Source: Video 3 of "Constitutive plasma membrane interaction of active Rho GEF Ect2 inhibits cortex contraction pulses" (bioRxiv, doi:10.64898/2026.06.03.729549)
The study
The authors express variants of Ect2, an activator of the small GTPase RhoA, in non-synchronised human U2OS osteosarcoma cells and film Rho activity and myosin at the cell cortex. Ect2 normally sits in the nucleus in interphase. The variant here, ΔN-Ect2 ("dN-Ect2" on the labels), lacks the autoinhibitory N-terminus and nuclear localisation signal, so it is constitutively active and outside the nucleus.

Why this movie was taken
To look at myosin downstream of Rho. Cells stably express mCherry-Myosin-IIA, the only signal shown, apparently in false colour (black/purple low, yellow/white high). TIRF microscopy images only the layer next to the coverslip. Three panels: left, EGFP control; middle and right, two examples of EGFP-ΔN-Ect2. Parts of neighbouring cells are visible; whether they are transfected is not stated. One frame every 20 s, 57 frames, clock 00:00 to 18:40 min:sec. Scale bar 20 µm.

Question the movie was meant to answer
How is Myosin-IIA distributed at the cell base, and how does it change over time, with and without active Ect2?

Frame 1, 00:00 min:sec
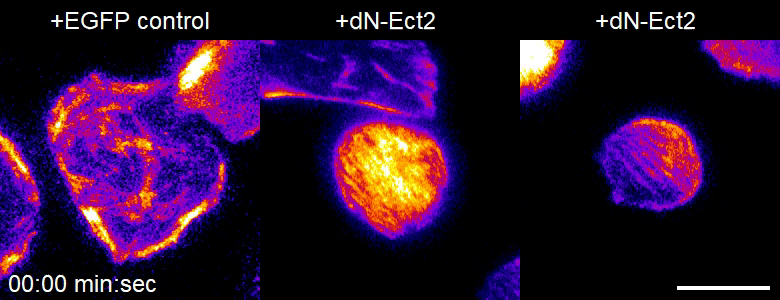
Myosin-IIA is the contractile motor of the cell cortex, and here it reports where the base of the cell can pull. In other work, active RhoA works through ROCK to promote phosphorylation of myosin's regulatory light chain, so that myosin assembles into bipolar filaments, and through formins to build the actin they pull on. In interphase, Ect2 is normally kept from this cortical pathway by nuclear storage and autoinhibition. ΔN-Ect2 escapes both, so the experiment asks how the basal myosin network responds to sustained Rho activation, whether with a steady load or with changing patterns.

The control cell is broadly spread and carries its myosin mostly in thick bundles along its concave and straight edges, with patchy internal bundles and myosin-poor areas between them, as expected of stress fibres and arcs. Both ΔN-Ect2 cells have smaller, rounder footprints, consistent with high contractility already pulling them in. One has dense myosin over nearly its whole base, in fine, roughly parallel striations. The other is polarised, with myosin enriched along one side and thin parallel fibres crossing a sparser region. This difference could reflect different ΔN-Ect2 levels, different mCherry-myosin levels, or two moments of a changing state, which a single frame cannot separate.

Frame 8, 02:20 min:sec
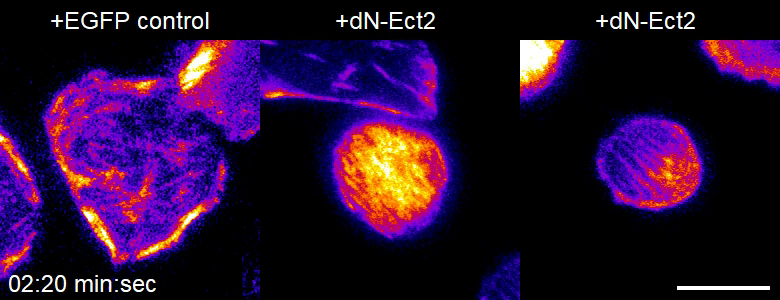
The polarised ΔN-Ect2 cell is relocating its contractile zone. Myosin-IIA fades from the top of its enriched side and builds up progressively further down that side and inward, while the thin parallel fibres largely keep their orientation. Its polarity is therefore at least partly a passing state. Probably the site of Rho activation moves and filaments assemble and disassemble locally, although flow of existing filaments could contribute, and Rho itself is not imaged here. The other ΔN-Ect2 cell keeps dense myosin across its base with only minor rearrangement, so a shifting pattern is not evident in every expressing cell.

The control is not static either: an internal myosin band strengthens within about 40 s, then largely disperses by 02:20, while the thick edge bundles persist. This resembles the spontaneous local Rho–myosin contraction pulses reported in other work on U2OS cells. Active Ect2 may thus be changing the extent and pattern of existing cortical dynamics.

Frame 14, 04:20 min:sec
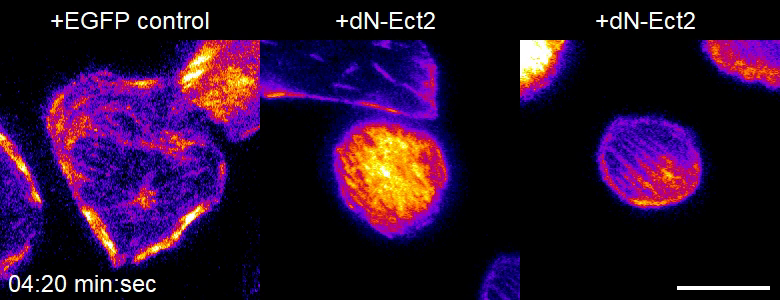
The control cell's basal cortex is contracting in local, short-lived episodes at changing sites. An internal myosin band assembles across the cell's middle within about a minute, is strongest around 03:20, then thins from one end. Meanwhile, older patches nearer the lower edge and left flank disperse, and a compact focus gathers in the lower cell by 04:20. The edge bundles barely change, so they are a more stable myosin pool. In other U2OS work, such pulses arise because Rho amplifies its own activation through GEF-H1, while myosin inhibits GEF-H1 with a delay (PMC7710677); that fits here but is untested. A neighbour raises myosin across much of its visible base from about 03:40, although closer membrane contact could add to the TIRF signal.

The polarised ΔN-Ect2 cell is handing its contractile zone on around its rim: Myosin-IIA drains from the top and upper right while it roughly doubles along the lower and left margins since 00:00. Opposite the zone, the myosin-poor upper-left edge spreads outward by one to two micrometres, as if released from tension. The dense cell shows no pulses like the control's and only a slight overall dimming, which bleaching could explain.

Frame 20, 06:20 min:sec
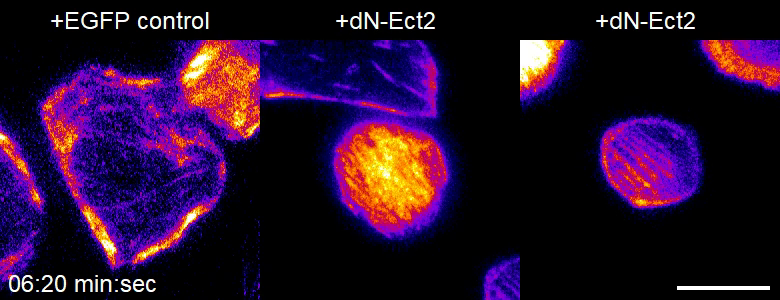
The polarised ΔN-Ect2 cell keeps passing its contractile zone around the base. Myosin-IIA drains from the lower-right flank, stays strong along the lower side around 05:00 to 05:40, and by 06:20 marks the left margin and nearby fibres, leaving the right side sparse. Loss behind matches gain ahead, as in a travelling zone. The parallel fibres keep their orientation, so the cell is not simply rotating. More likely, Rho activity moves and myosin assembles onto successive parts of the fibre array while disassembling behind, though Rho remains unseen. The upper-left edge, furthest out around 05:00, begins to draw in as myosin arrives.

The control's pulses end locally. The compact focus lasts until about 05:20, then is gone by 06:20, while a patch gathers against the left flank by 05:00 to 05:20 and then shrinks toward the edge. The mid-cell band survives mainly at its right end, leaving a myosin-poor centre. The dense ΔN-Ect2 cell remains essentially steady.

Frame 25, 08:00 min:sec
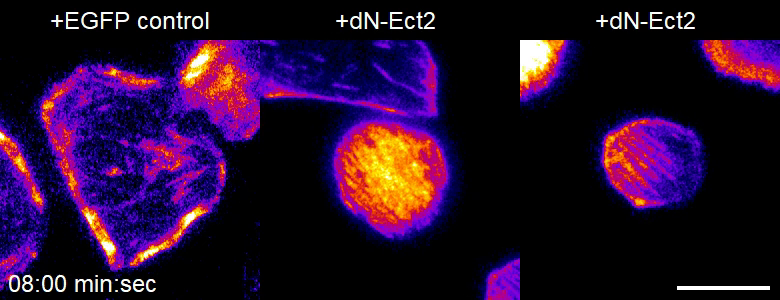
The polarised ΔN-Ect2 cell keeps carrying its contractile zone around the base, in the same rotational sense. Myosin-IIA builds on the left flank and along the upper-left rim while the right side stays sparse and the lower margin shrinks to a small remnant. Having begun on the right side, the zone has covered roughly half a turn or more in 8 minutes, over fibres that hold their orientation. Such persistence favours a propagating Rho signal over random switching, although a full circuit has not been seen.

In the control, contraction goes through a gap and then restarts. The old band's right end fades by about 07:00, then a branched myosin network reassembles there from 07:20 and extends inward, while a separate focus appears mid-cell by 07:40 and strengthens by 08:00. Renewal near a recent site fits delayed inhibition followed by recovery. The left-flank patch briefly strengthens at 06:40 before dispersing, and the neighbour's broad myosin rise recedes. The dense ΔN-Ect2 cell remains steady.

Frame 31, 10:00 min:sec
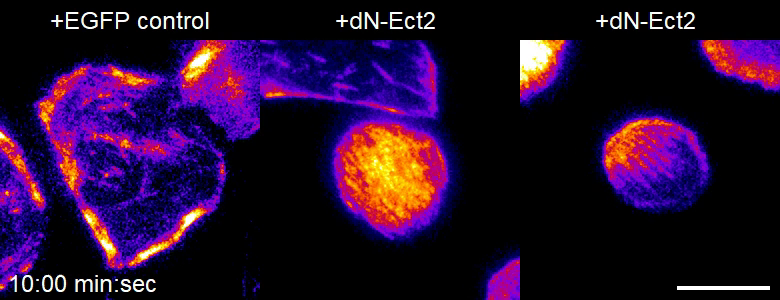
The polarised ΔN-Ect2 cell continues to carry its contractile zone around the base in the same sense. Myosin-IIA disappears from the lower margin by about 09:20 and recedes from the lower-left flank, while it builds along the upper-left and top rim. The zone is now approaching the side where it began, which strengthens the case for a circulating signal, probably Rho activity. The myosin-poor right edge has also edged outward slightly, as if the cortex relaxes and spreads once the zone has left.

In the control, the renewed pulse runs its course. The branched network and nearby mid-cell myosin give way to a dense focus that peaks around 08:40, sends a band leftward by 09:00, then loses its lower arm and thins into a strand. Filament assembly and contraction of the network could both contribute. A separate patch near the upper-left edge gathers from 08:40 and breaks into streaks, and the left flank strengthens at 10:00, so sites keep switching without a consistent path. The dense ΔN-Ect2 cell stays steady.

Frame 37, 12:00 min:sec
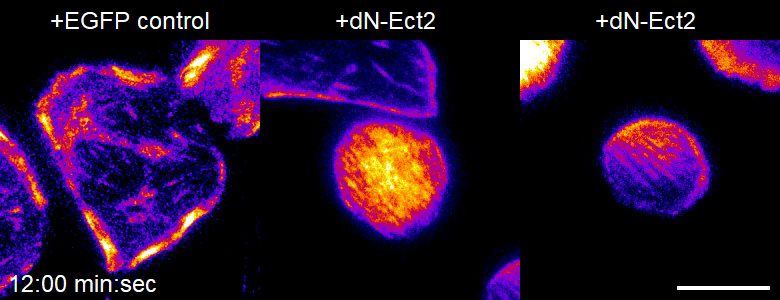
The polarised ΔN-Ect2 cell has almost brought its contractile zone back to where it began. Myosin-IIA drains from the left flank, spreads along the top, and reaches inward over the upper fibres from about 11:20. The right edge, sparse since about 06:20, regains myosin steadily through this interval and is well loaded by 11:40. The fibres again keep their orientation, so the zone has nearly circled a largely stationary array in about 12 minutes. This strongly favours a circulating signal, probably Rho activity with local inhibition and recovery behind it. The right and lower-right edge, long relieved of myosin, spreads outward by roughly two micrometres and is furthest out as myosin returns, so the cell's outline responds to the passing load.

In the control, the mid-cell strand fades from its right end by 10:40, while myosin on the left flank peaks around 10:20 and then thins. Myosin gathers at the strand's left end at 11:20 and branches upward. By 12:00 separate foci have assembled in the lower cell and again at mid-cell, so sites are re-excited without an ordered path. The dense ΔN-Ect2 cell remains steady.

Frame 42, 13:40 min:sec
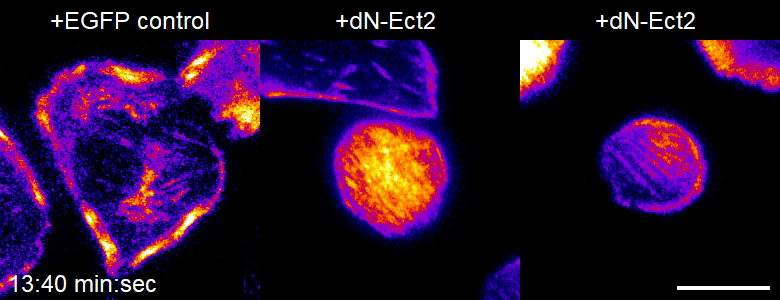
The polarised ΔN-Ect2 cell has now brought its contractile zone back to the flank where it began, essentially completing a circuit in about 13 to 14 minutes. Myosin-IIA drains from the upper-left rim and builds over the upper-right fibres, down the right flank and along the lower-right rim, while the left side becomes sparse. Because the fibres keep their orientation, myosin is probably reloaded onto a persistent array by a circulating Rho signal. Return to the same flank implies that it has recovered excitability, although one circuit does not establish a regular period.

In the control, separate mid-cell and lower foci become linked by a myosin column by 12:40. Its upper end then weakens while its lower part persists, suggesting that neighbouring sites were activated one after another or drawn together by contraction. The left-flank patch disperses, then a new network assembles below the upper edge by 13:40, with clear strengthening in the last 20 s. The dense ΔN-Ect2 cell stays nearly steady.

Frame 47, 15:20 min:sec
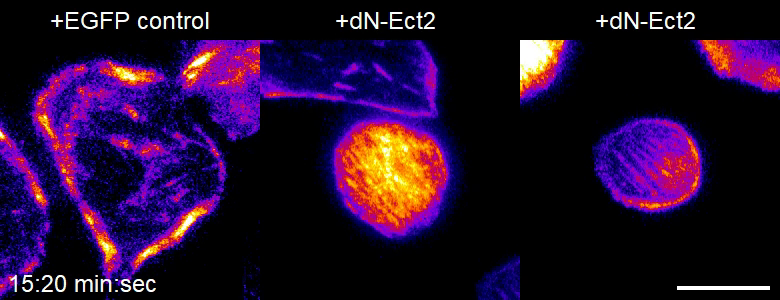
The polarised ΔN-Ect2 cell has started a second lap in the same rotational sense. Myosin-IIA fades from the top rim and upper fibres, concentrates on the right flank and nearby fibre ends, then strengthens along the lower rim by 15:00 to 15:20. Repeating the earlier route shows that the recovered flank can pass activity onward, supporting a self-sustaining circulating signal, probably Rho. Cell shape follows: the myosin-poor left edge spreads outward while the loaded right edge draws in by about a micrometre, as expected if contraction retracts one side and relaxation releases the other.

In the control, the lower myosin column loses about half its signal by 14:20 and most of it by 15:00. The upper network shrinks to a compact spot by 14:40, with a fainter remnant around it, while separate foci gather into a broken band across mid-cell and the left flank strengthens. Local disassembly and reassembly explain this better than wholesale transport, although contraction may compact each network. The neighbour's bright patch also disperses. The dense ΔN-Ect2 cell remains heavily loaded and steady; a slight brightening at 15:20 lasts a single frame and is too brief and small to read as a response.

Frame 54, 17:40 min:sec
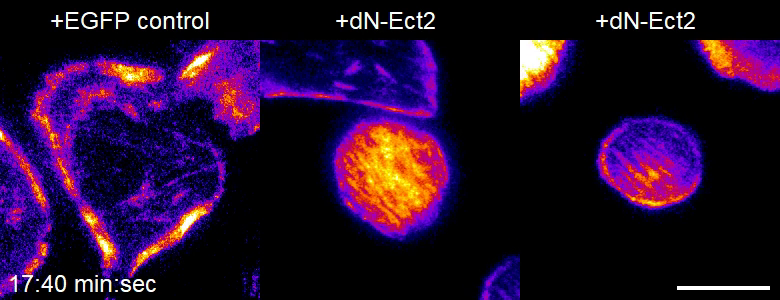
The polarised ΔN-Ect2 cell is continuing its second lap in the same sense. Myosin-IIA drains from the right flank, moves onto fibres in the lower cell, stays strong along the lower rim and builds on the left margin from about 16:20. The whole base was in a closely similar state around 05:20, so this pattern recurs after roughly 12 minutes, close to the first circuit. The left edge, which had spread while myosin-poor, rounds up and draws in as myosin returns, most clearly at the lower left, supporting a link between local contraction and shape.

In the control, the mid-cell band briefly strengthens at its right end around 16:00, then largely disperses by 17:20. Meanwhile, an arc assembles inside the upper-left edge, is strongest around 16:40 to 17:00 and begins to thin, while a small focus gathers in the lower cell by 17:40. These remain local pulses, probably limited by delayed inhibition. The dense ΔN-Ect2 cell stays heavily loaded and steady.

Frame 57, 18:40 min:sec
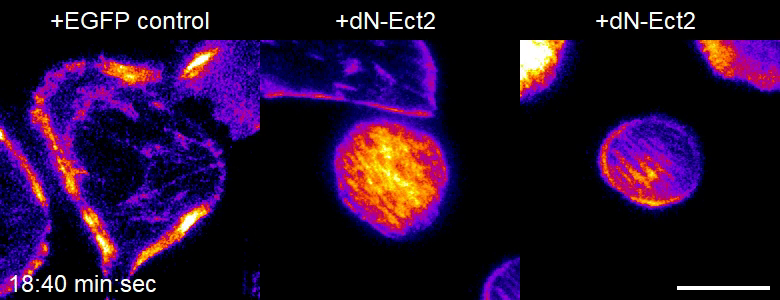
The polarised ΔN-Ect2 cell is carrying its contractile zone up the left side of its second lap. Myosin-IIA strengthens along the left margin toward the upper-left rim and on nearby fibres, while it thins on the lower-right rim and the right edge becomes sparse. The cell was in a similar state around 06:00 to 06:20, so the pattern again recurs after 12 to 13 minutes. Since ΔN-Ect2 is constitutively active, its activity state alone cannot easily explain the cycling. Probably feedback, such as delayed local inhibition of Rho or changing Ect2 recruitment, patterns it; neither is imaged.

In the control, the lower focus peaks around 18:00 and thins, while the upper-left arc keeps fading. A new myosin spur appears inside the left flank at 18:20 and is clearly stronger 20 s later, so local pulses continue to the end without an ordered path. The dense ΔN-Ect2 cell ends heavily loaded and has shown no comparable pulse: over the movie its interior myosin fluctuates locally by about 4% of its mean, against about 45% in the control interior. Active Ect2 thus accompanies two outcomes here, pulse-free sustained loading or a slow circulating zone, perhaps reflecting different expression levels.

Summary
Myosin-IIA loads the basal cortex where actomyosin is assembled, normally downstream of Rho and ROCK. In the control, stable edge bundles persist throughout, while internal networks assemble, compact and disperse within a few minutes at changing sites. Examples are the mid-cell band around 03:20 and the focus around 08:40. In other U2OS work such pulses reflect Rho amplification through GEF-H1 with delayed inhibition by myosin (PMC7710677).

The two ΔN-Ect2 cells behave differently, and neither shows the control's scattered pulses. One keeps dense, striated myosin across its rounded base for all 18:40, apart from a slow dimming of about 14% that bleaching could explain. The other sends a contractile zone, strongest at the rim and nearby fibres, around its base: right side at 00:00, lower-left by 06:20, upper-left by 10:00, right flank again by about 13:40, lower rim by 15:20 and left side by 18:40. Fibres largely keep their orientation, so myosin is probably reloaded onto a persistent array by a circulating signal. Rho is the likely candidate but is not imaged here.

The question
The movie answers this for the cells shown. Control myosin sits in persistent edge bundles plus transient, unordered internal pulses (00:00, 06:20 and 10:00 differ in the interior far more than at the edges). With active Ect2, fast local pulses are absent, and myosin is either dense and nearly constant across the base (middle cell, all frames; local fluctuation about 4% of the mean against about 45% in the control interior) or concentrated in a slow zone that travels around the cell. Comparing 00:00, 06:20, 10:00, 13:40 and 18:40 shows that zone leaving and returning. How common each outcome is, whether Ect2 level selects it, and whether Rho drives it cannot be judged from one control, two expressing cells and a myosin-only signal.

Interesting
First, the zone circulates in one sense for about one and a half laps, at roughly 12 to 14 minutes per lap, or about 5 µm per minute along the rim. I am confident of the circulation, but not of the mechanism. A companion movie of another cell (Supplementary Video 6) shows the Rho sensor and myosin circulating together, Rho slightly ahead, with Ect2 concentrated on the opposite side. That supports a Rho wave here, and argues against Ect2 simply accumulating where Rho is active. Some delayed inhibitor probably clears Rho behind the zone; in frog and starfish cells a Rho GAP trails Ect2-dependent Rho waves (PMC9206115). Acute ROCK or myosin inhibition, or local Ect2 recruitment, would test which feedback is needed.

Second, each stretch of edge retracts while myosin-rich and spreads while myosin-poor, over about 1 to 2.5 µm (04:20, 12:00, 15:20), so it is furthest out shortly before myosin peaks. Travelling contraction may therefore drive shape oscillation, or changing adhesion may contribute. Another ΔN-Ect2 cell filmed in 3D (Supplementary Video 4) rocks as its basal myosin circulates. Confidence in the link is good, in its cause moderate; traction-force microscopy would test it.

Third, the steady and circulating cells may be two regimes of one system, with strong activation saturating the cortex. This is speculative from two cells, and myosin reporter levels may also differ. Measuring EGFP intensity against dynamics, or titrating ΔN-Ect2 with an inducible promoter, would test it.

